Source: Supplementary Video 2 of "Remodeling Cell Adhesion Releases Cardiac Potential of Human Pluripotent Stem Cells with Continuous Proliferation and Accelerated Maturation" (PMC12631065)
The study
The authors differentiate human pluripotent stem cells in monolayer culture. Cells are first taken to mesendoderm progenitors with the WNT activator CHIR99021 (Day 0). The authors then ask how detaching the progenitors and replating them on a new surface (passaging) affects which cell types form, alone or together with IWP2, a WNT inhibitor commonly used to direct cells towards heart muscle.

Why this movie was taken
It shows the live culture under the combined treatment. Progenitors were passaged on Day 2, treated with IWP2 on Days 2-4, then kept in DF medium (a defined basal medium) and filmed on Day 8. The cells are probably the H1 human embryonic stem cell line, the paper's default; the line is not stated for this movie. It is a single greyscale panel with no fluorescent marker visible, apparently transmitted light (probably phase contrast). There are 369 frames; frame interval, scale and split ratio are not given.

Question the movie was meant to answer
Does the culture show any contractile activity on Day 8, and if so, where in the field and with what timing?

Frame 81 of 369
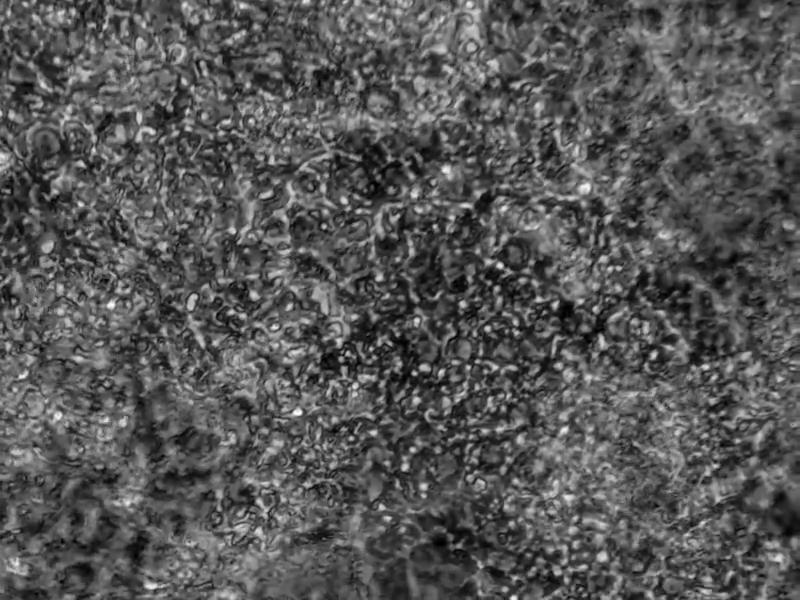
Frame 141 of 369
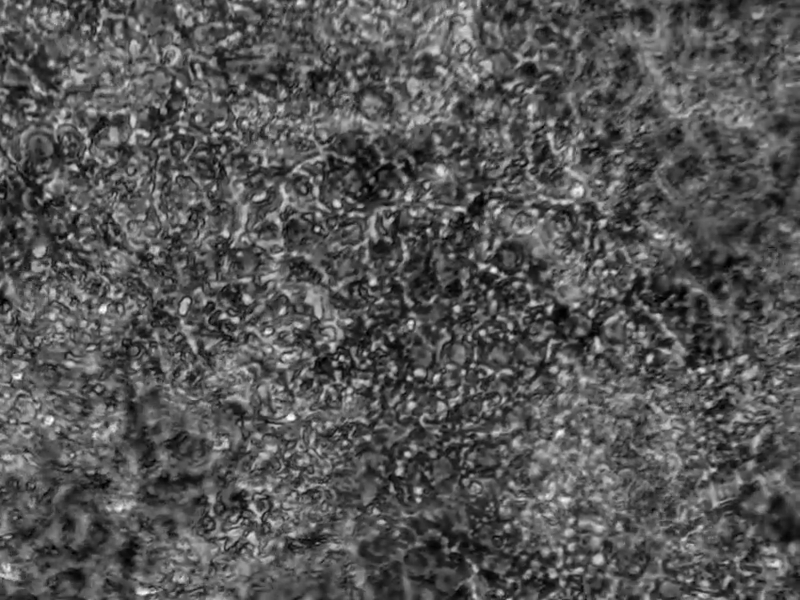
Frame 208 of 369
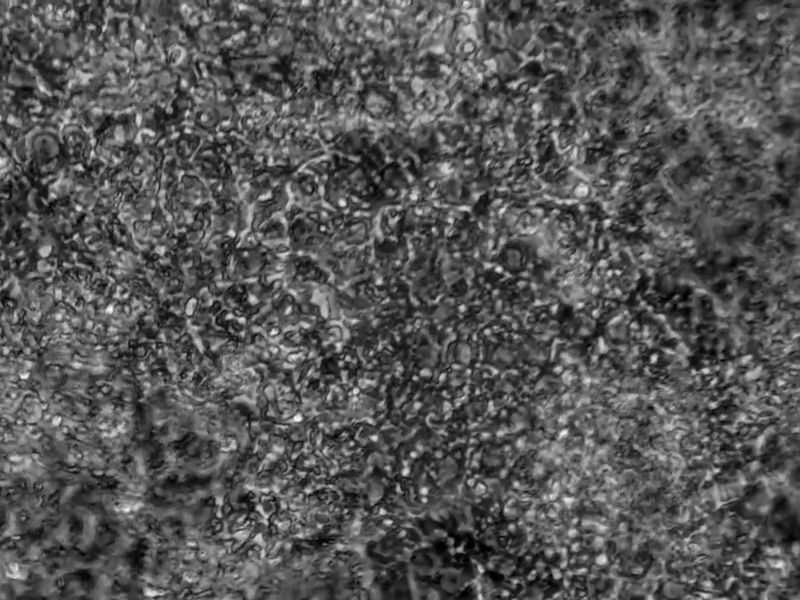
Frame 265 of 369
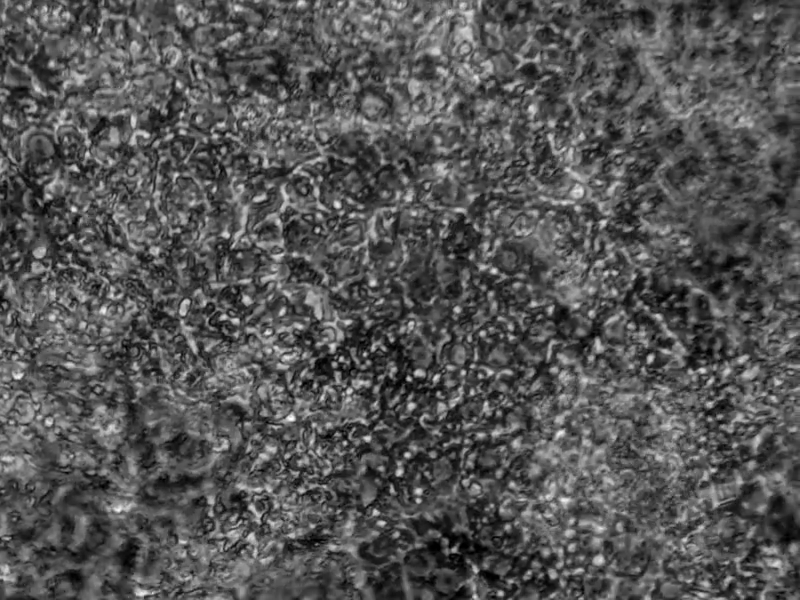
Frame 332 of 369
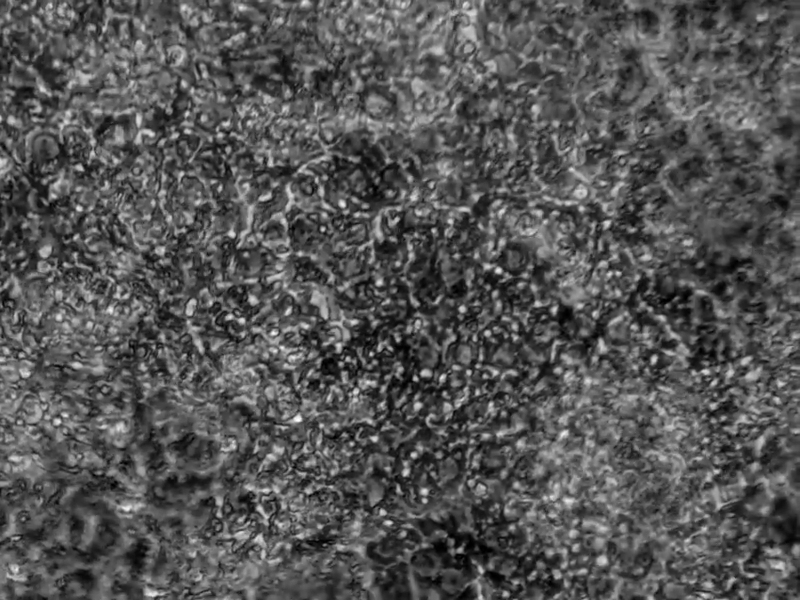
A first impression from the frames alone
Activation direction turns by graded steps over successive beats, then snaps back after the long interval. Seen: from about 75 to 134 and again from 200 to 259, each beat swings farther away from the softer corner, and the far side comes to shorten first. The beats at 152 and, by the softer corner, 277 are nearly straight again. The change is graded and repeats, so a simple switch between two fixed sources is not enough. Inference: two wavefronts whose relative timing slides a little each beat, so the line where they meet moves across the field. A drifting rotor or migrating pacemaker also fits. The sharp return after a pause favours sliding phase with a slip over smooth migration.

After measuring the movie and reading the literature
Heart-cell sheet's beat direction creeps, then snaps back
In one sheet of young human heart muscle cells, the side that shortens first shifted gradually from left to right over successive quickening beats and jumped back after a long pause; this happened after two of the three pauses filmed, and the cause is untested.

What drives this pattern is untested: there is no electrical map, the likely sources lie outside the field, and after the third of three pauses the pattern failed to repeat.

What is seen is firm. Measured by optical flow, the axis along which the tissue swings turns from -10 to +38 degrees over beats at frames 59-134, jumps back at 152, turns from -6 to +44 degrees by frame 259, and jumps back at 278. In these two cycles 11 of 11 steps go the same way; the first step after each pause goes slightly the other way. After the third pause the angle jumps to 25 degrees and stays at 16-25. Video 1, measured the same way, holds its angle for seven beats, flips by about 60 degrees over two beats and does not return, so the method does not create a sawtooth.

The turn is not only in the swing. One pattern, left half against right half, carries 78% of the beat-to-beat variation in shortening time and follows the angle at r = -0.98. In both graded cycles the left tends to lead early and the right late. The lower edge leads in 23 of 23 beats by plane fit, and vertical delay is nearly constant in the graded runs, so the wave turns rather than slows.

Frames appear to be missing after numbers ending in 2 or 8. With that corrected, intervals shorten by decreasing steps from about 22 to 17.4 source frames in two cycles before the next pause. That resembles Wenckebach conduction (established knowledge), but no blocked beat is seen in any of three pauses, and the arithmetic fits as well without one.

The reader's account is partly supported. Two inputs with a sliding delay fit best, at about 0.45. A travelling collision line is disfavoured, since the boundary stays near x = 440 px in 10 of 10 tilted beats, but no synthetic control showed that a moving line would be detected. No full phase slip is visible. Rate could explain much of cycles 1-2 (r = -0.74) but not cycle 3.

The paper reports only that the cells beat in the text, legends and figures examined; Fig 4 and Figs S1, S2, S4 and S5 were not viewed. Wandering pacemakers with transitional beats are known (PMC8920264). What is left as new is the repeated graded shift linked to interval shortening and a pause, in one culture. Contraction order can differ from electrical order (PMC7511828), so voltage or calcium mapping of the whole well is the deciding test.

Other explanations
1. Wenckebach-type block from an unseen faster source, alone or feeding one of two paths (about 0.3). For: intervals shorten by decreasing steps in 2 of 3 cycles and each of 3 pauses is only 1.26-1.29 times the interval before it. Against: 0 of 3 pauses show a local contraction (no positive control for a weak one); implied driver period differs (16.34 and 16.57), while mean interval per cycle is equally constant without a dropped beat (18.7, 18.6); cycle 3 is not monotone (18.6, 19.2); block alone does not turn the direction.
2. Automatic focus that pauses and warms up, with direction set by rate (about 0.15). For: angle against preceding interval r = -0.74 over b2-17 and -0.66 over all beats, so rate and direction are confounded in cycles 1-2. Against: cycle 3 shortens from 19.2 to 17.7 with angle 16-21 only.
3. Fixed electrical order with changing mechanics (about 0.06). Strain timing reverses, but strain is mechanically coupled; PMC7511828 shows that contraction order and electrical order can differ. Not excluded without electrical mapping.
4. Drifting rotor (about 0.03): no rotation around a core in the field; lower edge leads in 23 of 23 beats. A rotor outside the field is not excluded.
5. Artefact (about 0.01): angle is independent of timing; Video 1 has the same frame irregularity and no sawtooth. Against this dismissal: registration is imperfect, with mean correlation near 0.89 at late peaks and median 0.61-0.8 in a few blocks.

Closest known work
NEAREST: PMC8920264 (opened): pacemaker translocations in stem-cell-derived cardiomyocyte monolayers on MEAs, with transitional states over consecutive beats. Same: origin moves across beats in a spontaneous culture. Left as new: a repeated graded left-to-right shift tied to shortening intervals and reset by a pause, in one culture. Only passages were read.
PMC4452796 (opened in passages): neonatal rat monolayers with several initiation sites and pauses. Same: site switching. Differs: switches between numbered sites; no graded cycle in the passages read.
PMC12900431 (opened in passages): phase resetting, N:M locking and modulated parasystole with conduction delay in hiPSC-CM spheroids. Same: dynamics. Differs: paced spheroids and ECG, no wave direction.
PMC7511828 (opened in passages): motion direction depends on pacing site; contraction order can differ from electrical order.
PMC5644204 (opened in passages): co-cultures with heterogeneous conduction and shifted origins; nothing on Wenckebach in the passages read.
PMC9135279 (not opened): software for pacemaker instability.

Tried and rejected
Raw frame timing, replaced after finding apparent missing frames. Steepest-shortening maps, coarse and failing in weakly contracting patches, replaced by cross-correlation lags. Hidden contraction in the pauses: 0 of 3, mean speed down to 0.5-0.6 px per source frame, no positive control. Moving collision line: mid-point fixed in 10 of 10 tilted beats, no synthetic control. Angle as a function of last interval: correlated (r = -0.74) in cycles 1-2, breaks in cycle 3. Integer-clock test for a dropped beat: undecided. Searches on Wenckebach, phase slip and gradual pacemaker shift gave no direct match.

